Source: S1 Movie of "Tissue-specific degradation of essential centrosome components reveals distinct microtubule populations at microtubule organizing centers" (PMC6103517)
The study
The authors remove chosen centrosome proteins only from the developing intestine of live C. elegans embryos. They ask whether proteins that build microtubules at centrosomes are also needed where microtubules are organized at the apical cell surface. Tagged proteins are degraded by ZIF-1, expressed from an intestine-specific promoter.

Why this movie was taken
It follows one embryo whose intestinal cells are depleted of GIP-1 (GCP3, a core part of the γ-tubulin ring complex), over the period of the final intestinal divisions and polarization. Red is mCherry::TBA-1 (α-tubulin), made only in the intestine, so it shows microtubules and unpolymerized tubulin. Single panel, spinning-disk confocal. Time points are 5 min apart; the clock (h:min:s) runs from 00:00:00 to 01:30:00, and some frames repeat. Scale bar 5 µm. Added labels: asterisks, centrosomes; double-headed arrows, sister cells; "M" with white arrowhead, intestinal midline, which apical surfaces face. The numbers 1–4, the dotted outline and the yellow arrowhead are not explained in the caption.

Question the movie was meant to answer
How do intestinal cells lacking GIP-1 divide, and how are their microtubules arranged over time?

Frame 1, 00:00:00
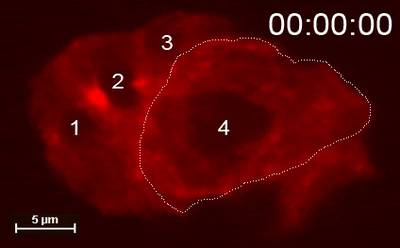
The intestinal primordium of a C. elegans embryo descends from a single E cell and here approaches its last main round of division, normally from eight cells to sixteen. In normal cells, γ-tubulin ring complexes at the centrosomes help build each spindle. After division, microtubule-organizing activity moves to the apical surfaces, which meet at the midline where the lumen will form. Removing GIP-1 from the gut alone asks whether cells without this core ring-complex subunit can still build a spindle and divide, and whether they can later build an apical microtubule array.

At the start, cell 4 appears to be in interphase or early in mitotic entry: its large nucleus still excludes tubulin, so its envelope is probably intact. Around it, mCherry::TBA-1 shows faint, short filaments within diffuse signal, presumably free tubulin, and no strong focus in this plane. The outlined cell is nearly 20 µm long, which might reflect an earlier failed division, but one frame cannot establish that. Next to it, two foci of unequal brightness flank the dark nucleus labelled 2. They are probably centrosomes gathering microtubules, so some focused assembly persists there, through residual GIP-1 or another route. No midline enrichment is evident yet.

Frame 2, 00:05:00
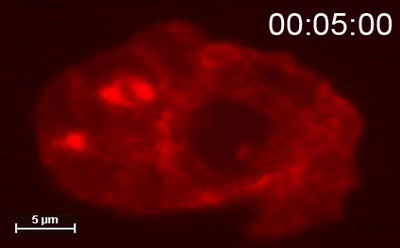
Cell 2 has entered mitosis and built a compact bipolar spindle. Tubulin no longer outlines a dark nucleus there, so the envelope has probably broken down, and the two foci have become strong poles with microtubules curving around a darker centre, where unlabelled chromosomes probably sit. Substantial spindle assembly is therefore possible despite GIP-1 depletion, perhaps through residual GIP-1, γ-tubulin ring-independent growth at centrosomes or chromosome-driven nucleation. The poles lie about 3 µm apart, closer than the roughly 4 µm between the earlier foci. Weak microtubules might fail to hold them apart, but spindle tilt could also shorten the view.

Cell 1 has also lost its dark nucleus and shows one intense focus. This could be a monopolar spindle or one pole whose partner lies out of plane.

Cell 4 still excludes tubulin from a large nucleus, so it has not followed its neighbours into open mitosis. Its microtubules remain dispersed around the nucleus and near the cell edge; a small spot overlapping the nucleus may be a weak centrosome.

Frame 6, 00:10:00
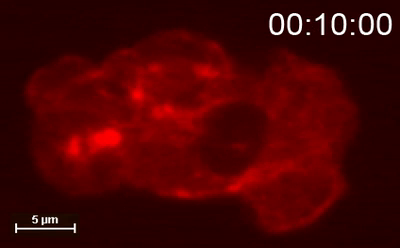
Cell 1 now appears to hold a short bipolar spindle. Two intense tubulin masses about 3 µm apart, separated by a thin dark gap where chromosomes could lie, have replaced its single focus. The earlier focus was therefore probably one pole with its partner out of plane, though a monopole that later became bipolar would look similar. The unequal masses could reflect uneven microtubule assembly or spindle tilt.

Cell 2 has probably finished anaphase and begun to divide. Its compact spindle has disappeared, and the tissue edge there, smooth at 5 min, now dips by about 0.6 µm between two bulges, as a cleavage furrow between daughters would make it. Their nuclei are not yet clear, so the division is inferred.

A rounded neighbour, probably cell 3 by its position, has three or four tubulin foci around a centre only slightly darker than its cytoplasm. Free tubulin seems to fill that centre, unlike cell 4's nucleus, so its envelope is probably open. More than two foci could mean extra or split poles, a loosely focused spindle after GIP-1 depletion, or a centrosome of cell 2's daughter lying against it. GIP-1 depletion has not stopped these gut cells from starting mitosis, although they enter it at different times.

Cell 4 still excludes tubulin from its nucleus, with only a faint spot overlapping it, so it remains before open mitosis. Its smaller nuclear profile may only be a different optical section.

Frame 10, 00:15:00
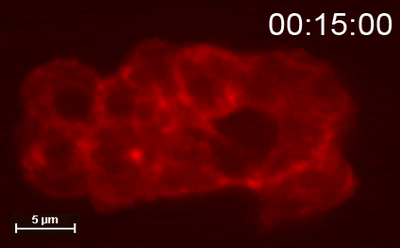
Cell 1 has probably completed anaphase and divided within five minutes, so the short spindle it built despite GIP-1 depletion could apparently separate chromosomes. Its two marked centrosomes support the bipolar reading. In its place lie two cells with dark, tubulin-excluding areas, probably re-formed nuclei. Foci on their outer sides are now about 8 µm apart, as expected for separated spindle poles, and tubulin concentrated between the cells may be a midzone remnant. The focus in the cell nearer cell 4 is sharper and brighter, which could reflect unequal centrosomal microtubules or focal depth. Whether the chromosomes were shared equally cannot be judged.

Two more cells with clear nuclei now sit beside this pair. They are probably cell 2's daughters, because the shallow notch in the tissue edge has deepened to about 1.4 µm between them.

Cell 3 may also have divided: a tubulin-rich boundary now crosses its region. Its microtubule foci have dispersed only partly. Two remain on either side of a weakly dark, nucleus-sized area next to cell 4, and a third lies across the boundary. Two foci beside one nucleus could be a pair of poles kept by a single daughter, as an irregular spindle might leave, or a neighbour's centrosome seen against it. A matching second nucleus is not clear, so its outcome is uncertain.

Cell 4 keeps its large nucleus and has still not entered open mitosis. No continuous midline array is evident.

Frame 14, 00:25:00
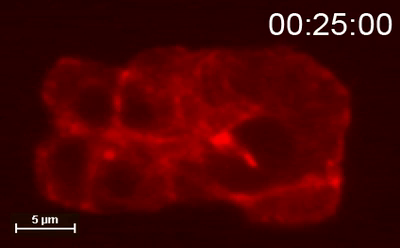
Cell 4 now appears to be assembling microtubules for a delayed mitosis. By 25 min it has an intense wedge of mCherry::TBA-1 at the nuclear edge, absent at 20 min, with a rod a few µm long running across the tubulin-free region and partly splitting it into two lobes. Centrosomal microtubules may be pushing into a fold of the nuclear envelope, or a bundle may lie between two nuclei, as after an earlier failed division. Free tubulin still has not flooded the dark region, so the envelope is probably not fully open. Only one strong focus is in view, so bipolarity cannot be judged.

Two sister pairs, marked at 20 min, support successful division of cells 1 and 2 despite GIP-1 depletion. The daughters' strong foci have faded, as expected when centrosomes lose mitotic activity, and their microtubules lie mostly near cell borders. One daughter again shows a small spot beside its nucleus. Tubulin between the pairs could be early midline enrichment or simply apposed cell edges.

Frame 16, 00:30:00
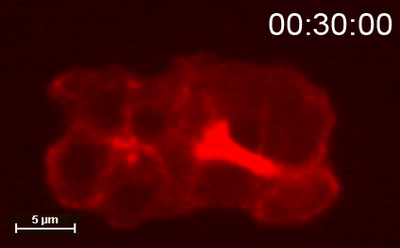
Cell 4 has greatly increased microtubule assembly, so GIP-1 depletion has not abolished it there. The wedge and rod are now one tapering mCherry::TBA-1 mass about 7 µm long. The rest of the cell has lost most of its fine filaments and looks smooth, perhaps because mitotic turnover has dismantled the interphase network and tubulin is going into the bundle. The large tubulin-free region is now close to cytoplasmic brightness, suggesting the envelope has begun to open, though dark pockets remain beside the mass. A thin line about 4 µm long could be envelope remnant, a microtubule bundle or a cell boundary.

The mass is broad at one end, with no second separate pole, unlike the earlier compact spindles. It could be monopolar, disorganized or tilted, and saturation hides its interior.

The divided cells keep clear nuclei and cortical microtubules. Tubulin has strengthened where they meet, near the persistent perinuclear spot; this may be early midline accumulation, though only as a local patch.

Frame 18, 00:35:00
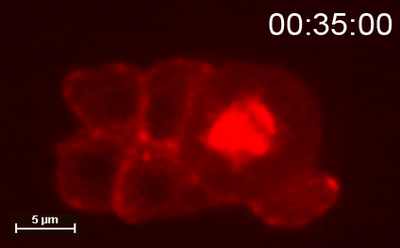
Cell 4 is now in open mitosis and has gathered its microtubules into a large but irregular spindle. The tubulin-free nuclear region and the thin line across it are gone, so free tubulin has probably flooded in after envelope breakdown. The cell has rounded up and its cortical microtubules have faded, as expected when mitosis dismantles the interphase array. The tapering bundle has become a compact mass about 5–6 µm across, fringed by short projections that are probably astral microtubules.

A dark slit about 2 µm long separates a thin tubulin band from the much larger remainder, and may hold chromosomes. The mass has several pointed corners, so it could be multipolar, as extra centrosomes from an earlier failed division would produce, or a tilted, unequal bipolar spindle. Saturation hides the poles.

The divided cells remain in interphase, with microtubules at their borders and one persistent perinuclear spot. Their midline patch has thinned to separate puncta, which weakens the case for steady apical accumulation so far.

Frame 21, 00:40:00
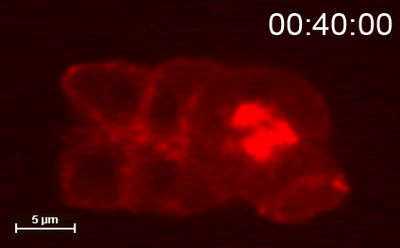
Cell 4 is still in mitosis and rearranging its spindle rather than pulling it apart. The two centrosomes marked at 35 min favour an unequal bipolar spindle then, but the mass has since become a separate lobe beside a larger, two-cornered one. The lobes are only about 2–3 µm apart, the cell remains rounded, and no furrow or re-formed nucleus is visible. Cells 1 and 2 left their compact-spindle stage within one interval, so this mitosis looks slower. Poorly balanced microtubules after GIP-1 loss could delay chromosome attachment and hold the spindle checkpoint on. The three corners could mean pole splitting or extra centrosomes, although rotation of a tilted bipolar spindle could look similar.

The divided cells now have a loose mesh of filaments and puncta where the two pairs meet, while their border signal is more broken. This partly revives the case for midline accumulation, but it is still patchy, and the perinuclear spot is no longer distinct.

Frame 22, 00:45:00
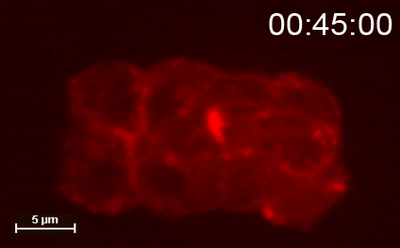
Cell 4 has probably left its prolonged mitosis, so its irregular spindle delayed progress without arresting the cell. The multi-cornered mass has broken down, leaving one intense bar of mCherry::TBA-1 about 3 µm long beside the already divided cells. About 9 µm away, at the opposite end, weaker foci sit next to a dark region partly ringed by tubulin, probably a re-forming nucleus. This fits anaphase or telophase, with the bar as a flattened pole and the faint lengthwise filaments between as midzone microtubules or new cell edges. The two ends differ strongly in tubulin, which could reflect unequal centrosomal microtubules, different mitotic timing or focal depth. No furrow is visible, so failed cytokinesis or one-sided spindle collapse remains possible, and equal chromosome sharing cannot be judged.

In the divided cells, the midline mesh has become a sharper line, but lateral borders are just as strong. This looks more like general cortical microtubules than selective apical accumulation.

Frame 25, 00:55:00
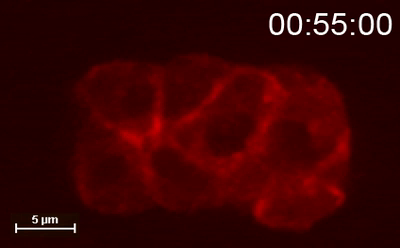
Cell 4 has probably completed its delayed division and returned to interphase, so its irregular spindle could still separate chromosomes into two nuclei despite GIP-1 depletion. By 50 min the intense bar had given way to a smaller focus beside a newly tubulin-free nucleus, with a second such nucleus and its own focus at the far end. By 55 min both strong foci are gone, as expected when centrosomes lose mitotic activity. The two nuclei, with centres about 6 µm apart, lie on opposite sides of a microtubule-rich border. This makes one-sided collapse or failed cytokinesis less likely, although the furrow itself was not seen and small chromosome errors would be invisible. The similar nuclear sizes argue against grossly unequal sharing.

The new daughters' microtubules now outline cell edges, repeating the earlier pairs' pattern. Where those earlier pairs meet, tubulin has concentrated into a bright spot, then a short streak, strengthening the case for local midline accumulation. Lateral borders remain strong, so selective apical organization is still unproven.

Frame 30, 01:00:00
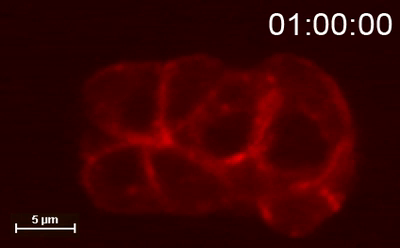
The gut cells now concentrate microtubules along a nearly continuous line where opposing cells meet, the best sign so far that an apical array can begin to form despite GIP-1 depletion. The earlier junction patch has extended beneath cell 4's inner daughter, ending in an intense streak about 2 µm long, while borders within the earlier pairs are thinner. Minus-end anchoring, stabilization or residual GIP-1 could sustain this enrichment. The broad border between cell 4's daughters remains strong, so selectivity is incomplete.

Arrows at 55 min marked these daughters as sisters, supporting completed division. Both remain in interphase, but the outer nucleus now excludes tubulin across about 5 µm, up from roughly 3.5 µm, while its sister stays near 4 µm. This weakens my earlier argument from similar nuclear sizes: unequal chromosome sharing is possible again, though unequal nuclear swelling or optical section could explain it. The inner sister has a small perinuclear spot, perhaps a weak interphase centrosome.

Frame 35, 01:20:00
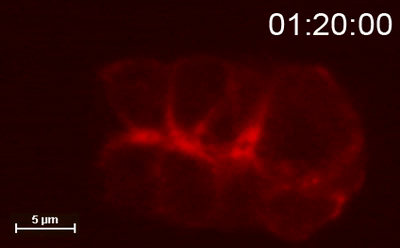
The gut cells have now polarized their microtubules toward the midline, so GIP-1 depletion has not prevented an apical array from forming. From 65 to 75 min the thin line thickened into a strong band, about 11 µm long by 80 min, while the outer parts of most lateral and basal borders dimmed. Bleaching or loss of focus could dim those borders but would not strengthen the midline, which brightened by about a fifth, so microtubules are probably being lost there and retained or built apically. This answers my earlier doubt about selectivity. Even the broad border between cell 4's daughters has narrowed outward into a wedge, brightest at its midline end.

No spindles or strong centrosomal foci accompany this change, which fits apical anchoring or stabilization, γ-tubulin ring-independent nucleation, or residual GIP-1. The band is still uneven, with a dimmer stretch beneath the inner sister, which has narrowed toward the midline. The sisters' nuclei stayed unequal from 65 to 75 min, about 5 versus just under 4 µm, so a momentary optical section is a weaker explanation, though unequal chromosome sharing is still unproven. Near the outer sister, scattered edge patches persist, so organization there lags or lies in another plane.

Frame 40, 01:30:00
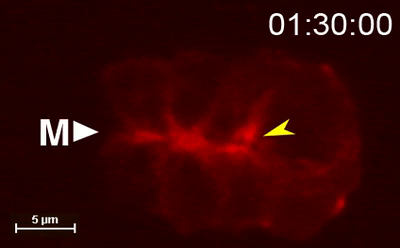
The gut cells are maintaining their apical microtubule array rather than building it further, so GIP-1 depletion has not made it collapse over these ten minutes. The marked midline confirms that the band lies where apical surfaces face each other. Total mCherry::TBA-1 and the midline signal have both held within a few percent since 80 min, while the outer stretches of some lateral borders in the upper row of cells have faded further by about 15%. General bleaching therefore cannot explain the contrast between midline and borders. Microtubules are probably still anchored or stabilized apically, without strong centrosomal foci.

The band is rearranging locally: its middle has broadened, and a thin streak now partly fills the dim stretch beneath cell 4's inner daughter. The wedge between cell 4's daughters persists at the unexplained arrowhead and extends away from the midline. The outer daughter's scattered patches have become a faint arc along its midline-side edge, with one bright spot left at the tissue's outer edge. Its large size and delayed division may have left its apical organization behind, though focal plane could contribute. Residual GIP-1 cannot be excluded.

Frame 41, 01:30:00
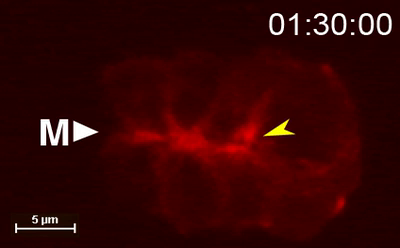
The gut cells show no new behaviour here: the clock is still at 01:30:00 and the same time point is repeated, so the hold says nothing about how stable or dynamic the microtubules are.

The array at this last time point still leaves one question open. Most mCherry::TBA-1 lies along the midline, but the wedge between cell 4's daughters has its brightest part about 1–2 µm off the band and a tail of roughly 4 µm leading away from it. These could be microtubules fanning out from a bent apical surface, or a lateral bundle not yet drawn into the apical array, perhaps because cell 4 divided late. In the study's plus-end (EBP-2) movie, growing ends also run along lateral borders from the midline in control guts, so a lateral tail need not be a defect. Tubulin alone cannot distinguish these; a membrane or apical polarity marker would. Overall, the movie supports slowed, irregular division in at least cell 4 and apical microtubule organization despite GIP-1 depletion, with residual GIP-1 still possible and no control here for normal timing.

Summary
Gut cells build spindles from centrosomal microtubules during division, then normally shift microtubule organization to the apical surfaces at the future lumen. Here, despite intended GIP-1 depletion, cell 2 formed a compact bipolar spindle by 5 min and cell 1 a short one by 10 min. Their daughters had tubulin-free nuclei by 15 min, and their strong centrosomal foci then faded. A neighbour, probably cell 3, had three or four foci at 10 min and kept some at 15 min, so its division may have been irregular; its outcome is unclear. Cell 4, large from the start, lagged. Microtubules massed beside and across its nucleus at 25–30 min, and its envelope had probably opened by 35 min. Its irregular, several-cornered spindle was still compact at 40 min. The cell appeared to leave mitosis by 45 min and had two interphase nuclei by 55 min. A patchy midline mesh at 40 min became a nearly continuous line by 60 min and a strong band by 80 min, while outer borders dimmed. At 90 min the band persisted, uneven but without strong centrosomal foci.

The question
The movie answers this partly. Cells assigned to GIP-1 depletion can build spindles and divide: 5–15 min shows this for cells 1 and 2, and 35–55 min for cell 4, whose spindle was irregular and apparently slow. Microtubules pass from dispersed (0 min) to centrosomal in mitosis, then to cell borders (15–55 min), and finally to the midline (60–90 min). Apical enrichment therefore does not visibly require normal GIP-1 levels. The study's EBP-2 movie agrees: growing microtubule ends concentrate at the midline in both its control and its GIP-1-depleted gut. Centrosomes may also use another route, since in the zygote γ-tubulin rings and AIR-1 act together to build centrosomal microtubules [PMC6684319]. This movie shows neither remaining GIP-1 nor a control, so it cannot prove independence from GIP-1 or say how abnormal the timing is. Apart from a notch between cell 2's daughters at 10–15 min, furrows were not clear, and chromosomes were not seen, leaving accurate segregation unknown.

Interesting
1. Cell 4's daughters differ in nuclear size: about 5 versus just under 4 µm from 60 to 75 min. After such an irregular spindle, this could mean unequal chromosome sharing, though unequal swelling or a lasting difference in optical section could explain it. The difference is repeatable but confidence in its cause is low. Histone imaging in full z-stacks, with DNA content measurements, would test it.

2. Cell 4 was already nearly 20 µm long at 0 min, and its spindle had several corners at 40 min. An earlier failed division could have left extra DNA and centrosomes. I am fairly sure that the spindle was irregular, but unsure why. Imaging from the preceding division with centriole, membrane and histone markers would tell.

3. A wedge of microtubules between cell 4's daughters remains partly off the midline at 90 min. It could be a bent apical surface or a lateral bundle, which control guts also have in the EBP-2 movie. Its presence is clear but its origin is not. PAR-3 and membrane markers would locate it, and microtubule plus-end tracking would show where growth starts.

